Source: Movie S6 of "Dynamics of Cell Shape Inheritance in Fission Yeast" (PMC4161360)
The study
The authors film the rod-shaped fission yeast Schizosaccharomyces pombe, wild-type and sixteen gene-deletion mutants chosen because they often fail to grow straight. They follow lineages over several generations, measure each cell's curvature after birth and before septation, and class it as straight or curved, to ask how a cell's shape relates to that of its progeny.

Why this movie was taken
It is the wild-type lineage, for comparison with similar movies of the mutants. It starts from a parental cell labelled 1; in the authors' naming scheme the daughters of 1 are 1.1 and 1.2. Cells sit on a lectin-coated glass-bottom dish under rich-medium (YES) agar, which keeps them growing as a flat layer in the focal plane, at 30 °C. There is a single panel in transmitted light, with no fluorescent marker. Each frame is a maximum-intensity projection of the 2 equatorial microns of a z-stack (planes 0.5 µm apart), after image registration. Frames are 10 min apart, with a printed clock from 0 to 550 min. Scale bar 10 µm.

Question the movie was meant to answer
In a wild-type lineage, what shape does each cell have at birth and before it divides, and how does that compare with its mother and its progeny?

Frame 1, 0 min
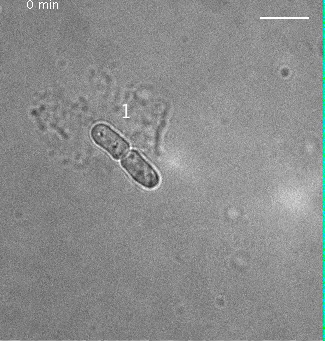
Fission yeast cells are walled rods that grow only at their tips and hold a nearly constant width. In this species, microtubules lying along the long axis carry the Tea1 and Tea4 polarity markers to the cell ends, where Cdc42 and actin direct secretion and wall synthesis, while turgor stretches the new wall. After birth, growth normally resumes at the old end inherited from the mother, and the new end made by division joins in later. At a threshold size the cell enters mitosis, stops elongating and divides at its middle with an actomyosin ring and a septum. A tip that strays off axis leaves a bend in the wall, so the movie asks whether such shapes pass to progeny or are corrected in wild type.

Here a division is finishing. Two sisters, each roughly 8–9 µm long and 4 µm wide, still touch end to end, and the deep notch on both sides of their junction suggests that the septum is being digested and the new ends are starting to round up. Both rods look straight, meeting at a slight angle. The label sits beside one sister, which is probably cell 1, though it could mean the pair. Growth cannot be judged from one frame.

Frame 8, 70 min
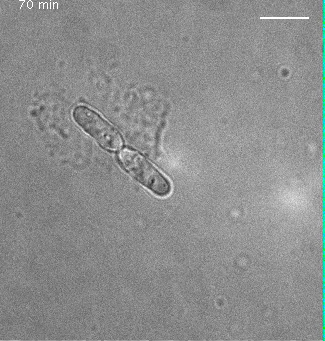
Both sisters are in interphase and elongating as rods, going from roughly 9 µm to 12–13 µm over 70 min at nearly unchanged width. This fits wall synthesis confined to the tips, with Cdc42 and actin probably keeping secretion there while the side walls resist turgor. Growth is gradual throughout, with no sudden jump.

The free old ends advance outward by about 5 µm (first sister) and 3 µm (second), while the junction shifts only about 1 µm toward the first sister. This does not locate the growth: because the sisters abut, growth at either new end would also drive the free ends outward. Old-end growth is expected after birth, but the start of new-end growth can be neither excluded nor timed here.

The new ends have become more rounded on either side of the notch, as turgor would do once the septum is digested, yet the sisters still adhere. Both have stayed essentially straight, so neither tip has strayed noticeably off axis. No septum is visible, so they are approaching, but have not visibly begun, the next division.

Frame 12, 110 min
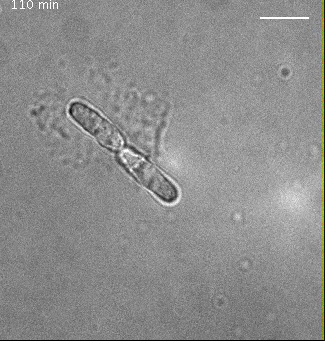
The first sister has stopped elongating while the second still grows, so the first is probably the one entering mitosis. The first sister's free old end creeps forward until about 90–100 min and then stays put at 110 min, with the junction almost stationary and her length near 14 µm. In this species tip growth stops in mitosis until the next cycle [PMC3956294], so a pause at this length fits Cdk1 activation. Nuclei and the actomyosin ring are not marked, and her middle holds only a vague dark spot, not a clear septum.

The second sister lengthens by about 2 µm in 40 min, reaching 15–16 µm at almost unchanged width, with her old end moving outward on axis. Polarity therefore probably still directs wall delivery squarely to her tip. Her advance also looks smaller in the last 10 min, but one small step near the measurement limit is weak evidence. The paler patch with oblique lines in her new-end half is more likely a focus or tilt effect than a division wall.

Both rods remain straight. Because they adhere and can push each other, their new-end growth still cannot be judged.

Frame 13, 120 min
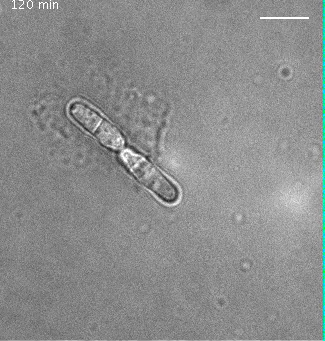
The first sister has reached cytokinesis: a thin, straight septum now spans her middle, square to the long axis, where no clear wall was visible 10 min earlier. In fission yeast, Mid1 leaving the central nucleus marks the ring site, while Pom1 gradients from the tips keep it away from the ends. The constricting actomyosin ring guides glucan synthases that build the septum inward, slowly from early anaphase B and much faster after telophase begins [PMC5993333]. Her growth pause since about 90–100 min was therefore probably mitotic, and septation may already have begun by 110 min. The septum splits her roughly 14.5 µm length into near-equal halves, and her old end still does not advance, as expected when wall synthesis shifts from tips to middle. A tiny central opening could be missed.

She is still straight before separation, so her daughters should inherit straight side walls. The second sister, though slightly longer, shows no convincing septum, again suggesting that the two are slightly out of step.

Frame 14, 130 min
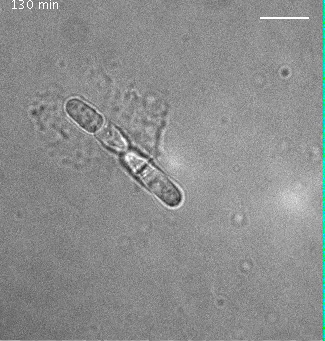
The first sister has finished dividing: her two halves are now separate daughters, still touching end to end. Within 10 min of the septum looking complete, a notch has formed around it and the outer daughter's new end has changed from flat to rounded. This fits what is known in this species, where the glucanases Eng1 and Agn1 digest the primary septum and the surrounding wall, and turgor then bulges the secondary septum into a new end. The outer daughter is born straight, roughly 8–9 µm long. The inner daughter looks paler and shorter, but is probably tilted out of focus, so her birth shape is less certain.

The second sister has barely lengthened: both her ends shift outward by nearly the same amount, probably pushed by the separating daughters. A dark line now crosses her, possibly a septum. It lies closer to her new end than to her middle, so tilt or uneven focus could still explain it.

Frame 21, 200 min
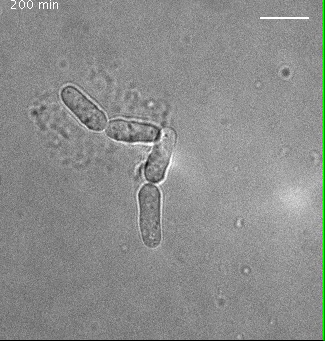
Both cycles have restarted: the second sister had separated by 140 min, and the four daughters are now elongating straight rods in interphase, without clear septa. The labels 1.1 and 1.2 at that division confirm the first sister as cell 1. The dark line at 130 min was not the second sister's septum, because it persists inside her inner daughter after separation and is probably an out-of-focus edge.

The outer daughters reach about 12–13 µm and the inner ones about 11 µm at steady width, consistent with tip-directed wall synthesis. The chain folds sharply between the inner daughters, mostly by 180 min. Their old ends meet there, so growth or separation probably pushes them head-on until the weak contact slips; the walls themselves stay stiff. Cell 1.2 also settles into focus as a straight rod, like 1.1, so straightness passes from cell 1 to both daughters so far. The other inner daughter's far end still looks tilted beside 1.2, leaving its slight bend uncertain.

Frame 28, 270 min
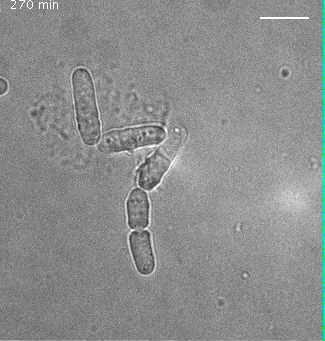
The second sister's outer daughter completes a whole cell cycle. She lengthens gradually to about 15 µm by 230 min and then gains no more than about 0.5 µm, as expected if mitosis has halted tip growth. She lays down a septum near her middle by 250 min, keeps it at 260 min and has separated by 270 min, about 130 min after her birth. At separation both new ends bulge, fitting glucanase digestion and turgor; her daughters are straight and about 8 and 9 µm long. A straight mother again yields straight progeny.

Cell 1.1 reaches about 15.5–16 µm and has hardly lengthened since 260 min, so she may be in mitosis, though she has no clear septum; cell 1.2 is about 14 µm. Cell 1.1 thus stalls at almost the same length as the outer daughter did, though she is older: time to division varies more than length between these relatives. The other inner daughter may have an oblique septum across her middle, but her uneven focus has misled before.

The angle between 1.1 and 1.2 closes from about 140° to near 90°, mainly after 220 min. Growth in the crowded chain probably pivots them at their weak contact, since neither wall bends.

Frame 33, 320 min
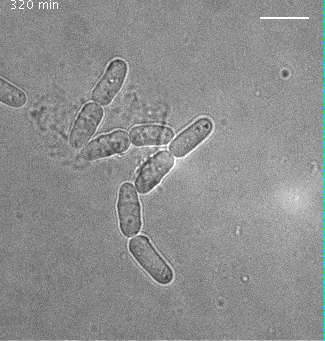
The three remaining cells complete their cycles, so the lineage becomes eight growing cells. Cell 1.2 separates by 280 min, the second sister's inner daughter by 290 and 1.1 by 300, roughly 150, 150 and 170 min after their births. The oblique septum suspected at 270 min was therefore real, and 1.2 had probably begun cytokinesis too, its septum unseen. Cell 1.1 shows a near-central septum at 280 min and stays joined at 290, consistent with septum completion preceding wall digestion.

Seven look essentially straight, and the inner daughter's possible bend is not inherited. Cell 1.1.2, from a straight mother, may curve slightly, but her swollen new end makes one wall look more curved than the other. The newest six are about 9–11 µm; the earlier pair has elongated to about 10.5–11.5 µm, probably by old-end growth.

As 1.2 splits, 1.1 swings about 20° in 10 min; 1.1.1 and 1.2.1 now meet at about 40°. Separation and growth probably push cells around weak contacts, bending the chain while leaving individual walls straight.

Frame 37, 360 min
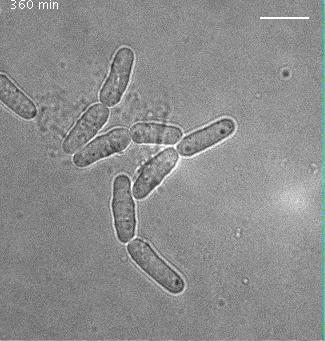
All eight cells stay in interphase and elongate without visible separation. Most gain about 2–2.5 µm in 40 min and the second sister's oldest granddaughters about 2.5–3 µm, reaching roughly 14 µm; 1.2.2 gains only about 1.5 µm. Widths hardly change, so wall synthesis is still confined to the tips. The lag in 1.2.2 may reflect her smaller birth size or her wedged position, though the difference is near the measurement error.

Growth also rearranges the chain. The angle between 1.1.1 and 1.2.1 narrows from about 40° to 20–25° and their ends slide past each other, leaving them nearly side by side. One oldest granddaughter similarly slides her tip along her cousin's flank. Elongating cells probably lever one another around weak contacts.

Cell 1.1.2 is now mildly but clearly bent: both side walls bow the same way, turning her axis by roughly 25–30° along her length. Tilt alone would not bend a straight rod's outline. Her mother was straight, so the bend arose at or after birth, perhaps because a tip grew off axis. The other rods look straight. One oldest granddaughter shows several faint cross-lines near her middle, not a single convincing septum, so mitosis or cytokinesis is possible but unproven.

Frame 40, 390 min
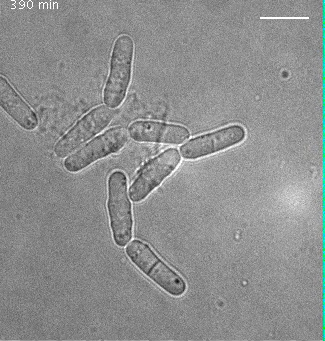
The second sister's outermost granddaughter reaches cytokinesis first, about 120 min after birth and close to her mother's timing. A faint midline at 380 min becomes a sharp septum by 390 min, square to her axis and near her middle. She lengthens by only about 0.5 µm, as expected when wall synthesis shifts from tips to division site during mitosis and septation. She is straight before division.

Her sister grows by about 1.5 µm but then holds near 15 µm from 380 to 390 min, with no clear septum; she too may be entering mitosis, slightly later and slightly longer. The cross-lines in her at 360 min were therefore probably not a septum. In the inner pair, the outer cell shows a short, faint midline only at 390 min, possibly an early septum.

Cell 1.2.2 now gains about 1.5–2 µm in 30 min, like most neighbours, so her lag has not persisted. Cells 1.1.1 and 1.2.1 lie almost parallel as growth slides them together. Cell 1.1.2 remains mildly bent, but less so, by about 20°: she has added about 2.5 µm since 360 min, and largely straight growth leaves the bend a smaller part of her shape.

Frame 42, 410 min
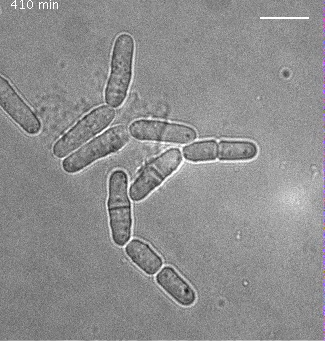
The second sister's descendants are going through cytokinesis in close succession, while none of cell 1's four granddaughters shows a convincing septum. The outermost granddaughter's septum is notched by 400 min and split by 410, with both new ends rounded. In the inner pair, the outward-pointing cell had only a faint midline at 390 min; it was an early septum, which is complete-looking at 400 and flanked by notches at 410, about 120 min after her birth. The four newborns are straight, about 7–9.5 µm long. Digestion of the septum and surrounding wall, followed by turgor-driven bulging, probably explains the speed.

The outermost cell's sister forms a faint septum by 400 min that sharpens by 410, so these sisters divide within about 20 min of each other. The remaining inner cell probably has one too.

Cell 1.2.2 lengthens by about 1 µm, and her dark band extends outside her outline, so it is not a septum. Her advancing tip probably helps swing the neighbouring pair about 15°. Cell 1.1.2 barely lengthens, so she may be entering mitosis, and she is still mildly bent.

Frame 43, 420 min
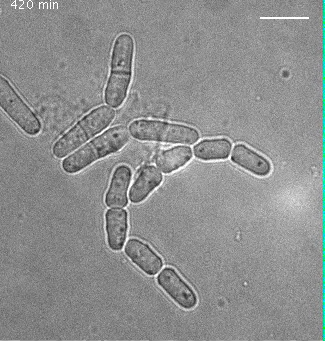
The second sister's branch has finished this round of division, and cytokinesis now reaches cell 1's branch. The outermost granddaughter's sister and the remaining inner cell both split between 410 and 420 min, giving straight daughters about 8–9 µm long, though the inner cell's pair is poorly focused. The already notched pair hinges by about 30°, probably as wall digestion and turgor-driven rounding leave an uneven last attachment. That bends the chain, not the cells.

Cell 1.1.2 acquires a sharp septum across her middle about 120 min after birth. Fainter midlines appear in 1.1.1 and 1.2.1, probably early septa. None of the three has measurably lengthened, supporting a switch of wall synthesis from tips to middle; 1.1.2's pause at 410 min was therefore probably mitotic. She is still bent by about 20° before division, more than any other well-focused septated cell so far. Her septum lies close to the bend, so division may partition it, leaving two straighter halves.

Cell 1.2.2 gains about 0.5 µm, with no convincing septum.

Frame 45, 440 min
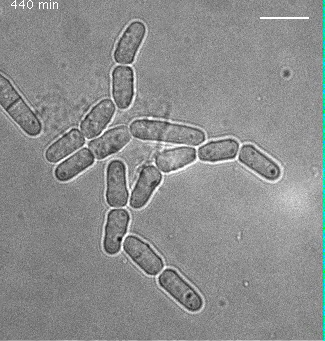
Cell 1's branch nearly completes this round of division. Cell 1.1.2 splits by 430 min. The faint midlines in 1.1.1 and 1.2.1 sharpen into full septa at 430 and separate by 440, confirming early cytokinesis at 420. Those two pairs suddenly span about 2 µm more as their flat new ends bulge, too fast for ordinary tip growth and consistent with turgor expanding the freed septal wall. This also spreads and tilts neighbours.

The six newborns are about 9 µm long. Five are essentially straight; the outer daughter of 1.1.2 keeps a slight bend, both walls bowing the same way, whereas her sister's midline is straight. Division has therefore shared the mother's bend unequally. The new kink between those sisters lies at their junction.

Cell 1.2.2 remains undivided about 160 min after birth, whereas her sister 1.2.1 has separated. She is still growing, to about 15.5 µm. Her end touching 1.2.1 stays put while the opposite, old end advances and pushes the neighbouring pair outward, favouring old-end growth. The second sister's newborns are also elongating, most by about 1 µm.

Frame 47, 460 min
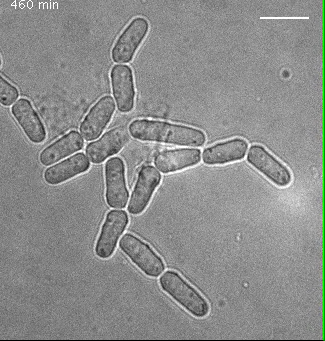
Fourteen newborns have settled into interphase growth, while 1.2.2, the only undivided cell of their mothers' generation, has stopped elongating. Most newborns gain about 1 µm in 20 min, from roughly 9 to 10 µm, at steady width, so wall synthesis has probably returned from the septum to the tips. They remain essentially straight, although 1.1.2's outer daughter may keep a slight bend.

Cell 1.2.2 stays near 15.5 µm with both ends almost stationary, about 180 min after birth. The pause fits mitosis, but a short dark mark near her middle does not span her width and could be a granule, so septation is unproven.

The pair beyond her old end still moves outward while she does not grow. The elongating, poorly focused cell beside her is therefore probably pushing them, and may have shared the push credited to 1.2.2 at 440 min. Growth similarly swings a cell in the second sister's branch by about 15° as her tip slips past her neighbour.

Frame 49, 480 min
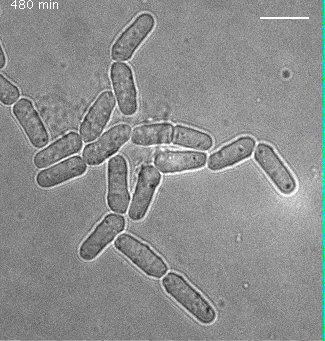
Cell 1.2.2 finally completes cytokinesis, bringing the followed lineage to sixteen cells. A straight septum spans her middle at 470 min, where the short dark mark lay at 460, so that mark was probably early septum and her growth pause mitotic. By 480 min, about 200 min after birth, notches flank the division site, fitting wall digestion. Her sister 1.2.1 needed about 160 min, yet both stopped elongating near 15.5 µm. Cell 1.2.2 was born shorter, about 7.5 µm against about 9, and grew slowly at first, so she probably needed longer to reach the size at which this species enters mitosis, sensed in other work through Cdr2 at the cell middle [PMC3956294]. Her two daughters are straight and about 8–8.5 µm long. They meet at a slight kink confined to the junction, while their new ends are still fairly flat.

The other newborns remain in interphase, most gaining roughly 1–1.5 µm at steady width. The pale cell beside 1.2.2 elongates as the pair ahead of her moves out by a similar distance, supporting her as a pusher. A daughter of 1.2.1, previously blurred, settles into focus as a straight rod, so tilt had hidden her shape. Only 1.1.2's outer daughter remains slightly bent.

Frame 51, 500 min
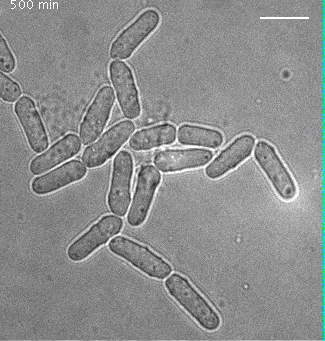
Cell 1.2.2's daughters finish separating, then the expansion slows. By 490 min a clear cleft lies between them and their flat new ends have rounded. The pair gains about 2 µm in span during that first 10 min, but under 1 µm by 500 min, as expected if turgor quickly bulges the freed septal walls before slower growth takes over. Most of the displacement carries the outer daughter away. Both rods, now about 9–9.5 µm long, remain straight, with the kink still confined to their junction.

The other cells stay in interphase, most gaining roughly 1 µm without a clear septum, so wall synthesis probably continues at the tips.

The pale cell also advances about 1 µm, but the neighbour ahead now swings by about 10°: her inner end slips aside while her outer end hardly moves. Combined pressure from the pale cell and 1.2.2's outer daughter probably turns her about that outer contact. She stays straight, so crowding still reorients rods more readily than it bends them.

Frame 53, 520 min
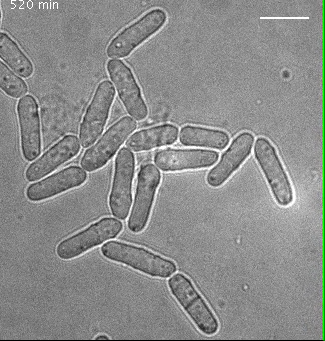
The second sister's branch enters its next round of cytokinesis. The end cell of its outer chain, probably a daughter of the outermost granddaughter and so about 110 min old, builds a sharp septum across her middle by 520 min, with none clear at 510. She lengthens by no more than about 0.5 µm, to roughly 15 µm, as expected once wall synthesis moves from tips to division site. She is straight before division, like her mother, and shows no notches yet, so wall digestion has not visibly begun.

The rod touching her gains about 1.5–2 µm and reaches a similar or greater length without a convincing septum, again showing that length alone does not set division timing.

Cell 1.2.2's daughters, now about 10–10.5 µm, and the pale cell keep elongating. The neighbour ahead swings another 10°, supporting combined pushing. Cells entering from outside, probably another colony, rotate similarly; contact and growth turn these rods without visibly bending them.

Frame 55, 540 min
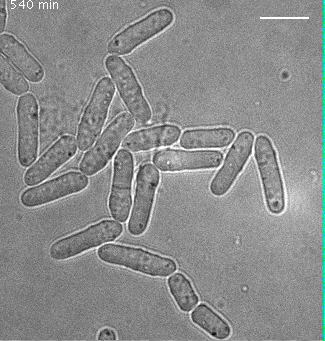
The second sister's branch moves further into its next round of cytokinesis. The end cell keeps her sharp septum at 530 min and has split by 540. Both new ends are rounded, and the pair spans about 2 µm more, fitting wall digestion followed by turgor-driven bulging. Her daughters are straight rods about 8–9.5 µm long; the roughly 20° kink lies at their junction. Straightness therefore passes through another division.

A second cell, probably from the outermost granddaughter's sister and so about 120 min old, has a thin septum across her middle by 540 min. She stays near 14.5 µm, as expected when tip growth pauses. The rod touching the new daughters also nearly stops elongating, at about 16 µm, so she may be in mitosis, but shows no septum.

Cell 1.2.2's daughters and the pale cell keep growing. The pushed neighbour and her outer sister close their angle from about 60° to near 40°, pivoting at their shared contact. The outer one may bow slightly.

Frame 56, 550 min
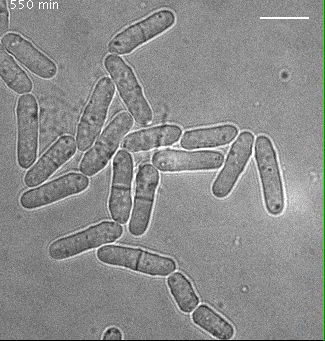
The second sister's branch continues its round of cytokinesis. The rod touching the newborn daughters now has a strong septum near her middle, so her stalled growth at 540 min was probably mitotic. She is still about 16 µm long and straight. She is probably the sister of the cell that septated by 520 min, which puts these two about 30 min apart. The rod beside the cell already septated at 540 min also acquires a midline septum without measurable lengthening, and that cell's own septum sharpens. At the opposite end of the colony, 1.1.2's outer daughter, about 120 min old, shows a fainter midline that may be an early septum.

That daughter was slightly bent at birth but is now close to straight at about 15 µm. She probably lost the bend because new wall was added on axis at her tips while the old bent part stayed as it was, so her curvature shrank as she grew.

The newborn pair gains only about 0.7 µm in span, as expected once rapid new-end bulging gives way to slower growth. A cell from the outside colony advances about 2.5 µm, probably pushed.

As the movie ends, straight mothers have mostly produced straight progeny. Cell 1.1.2, from a straight mother, is the main exception, and her own progeny have ended nearly straight. Contact mainly reorients these stiff-walled rods.

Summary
Fission yeast stay rod-shaped by restricting wall synthesis to their tips. In other work, microtubules and Tea1/Tea4 place Cdc42 and actin there, then an actomyosin ring redirects synthesis to mid-cell at division. None of these was labelled here. Two newly divided sisters (0 min) elongated at nearly constant width from about 9 µm to 14–16 µm. Both had divided by 140 min, giving four cells. Eight were present by 300 min and sixteen by 480 min, after rounds that became steadily less synchronous. At well-resolved divisions, elongation stopped about 10–30 min before a septum was clear at mid-cell. Notches then formed, and flat new ends bulged within about 10–20 min, adding about 2 µm to the pair. This fits the known 5–10 min turgor-driven bulging of the septum as its middle layer is digested [PMC8221806]. Cells divided at about 14–16 µm although observed cycles lasted about 130–200 min. Growing rods pushed one another, folding the chain from about 150 min onward. At 550 min a seventeenth cell had been born and several others had septa.

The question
Wild-type cells are mostly straight at birth and before septation, like their mothers and progeny. Straight septated cells at 120, 250–260, 390 and 520 min gave straight newborns at 130, 270, 410 and 540 min. The best-resolved exception is 1.1.2. Her mother was straight (280–290 min), but she was bowed by about 25–30° at 340–360 min and by about 20° when septated at 420 min, against about 15° or less in other well-focused septated cells. Her daughters divided the bend unequally: the inner was nearly straight, and the outer fell from about 20° at 440 min to under 10° by 520–550 min. Thus one mild bend arose from a straight mother and was largely lost within about one generation. The second sister's inner daughter looked bent at 200 min, perhaps from tilt, but had straight progeny by 290 min. This is one mild case; some cells were tilted, and the last generation is mostly undivided.

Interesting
1. Sisters 1.2.1 and 1.2.2 separated about 160 and 200 min after birth, yet both stopped elongating near 15.5 µm. Cell 1.2.2 was born shorter (about 7.5 against 9 µm) and at first grew slowly. Size-triggered mitotic entry, known in this species [PMC3956294], would lengthen her cycle. The lengths are fairly sure; one pair cannot prove the cause, and crowding may have slowed her. Test: relate birth length, growth rate and cycle time in many sister pairs, with and without Cdr2.

2. The bend in 1.1.2's line faded as cells grew (360–550 min). The old wall may stay bent while straight tip growth and division dilute and partition the curve, or tips may actively steer back. The decline is fairly clear, the mechanism unknown. Test: mark the wall with lectin or beads, and ask whether the old bent segment itself straightens, in wild type and *tea4Δ*.

3. Pushed rods pivoted by tens of degrees (150–270 and 480–540 min) while staying essentially straight. Weak cell–cell contacts may yield before stiff walls bend, or polarity may correct small deflections. The pivoting is clear; which explanation holds is not. Test: confine rods in bent microchannels, release them, and compare recovery in wild type, *tea1Δ* and microtubule-depolymerized cells.

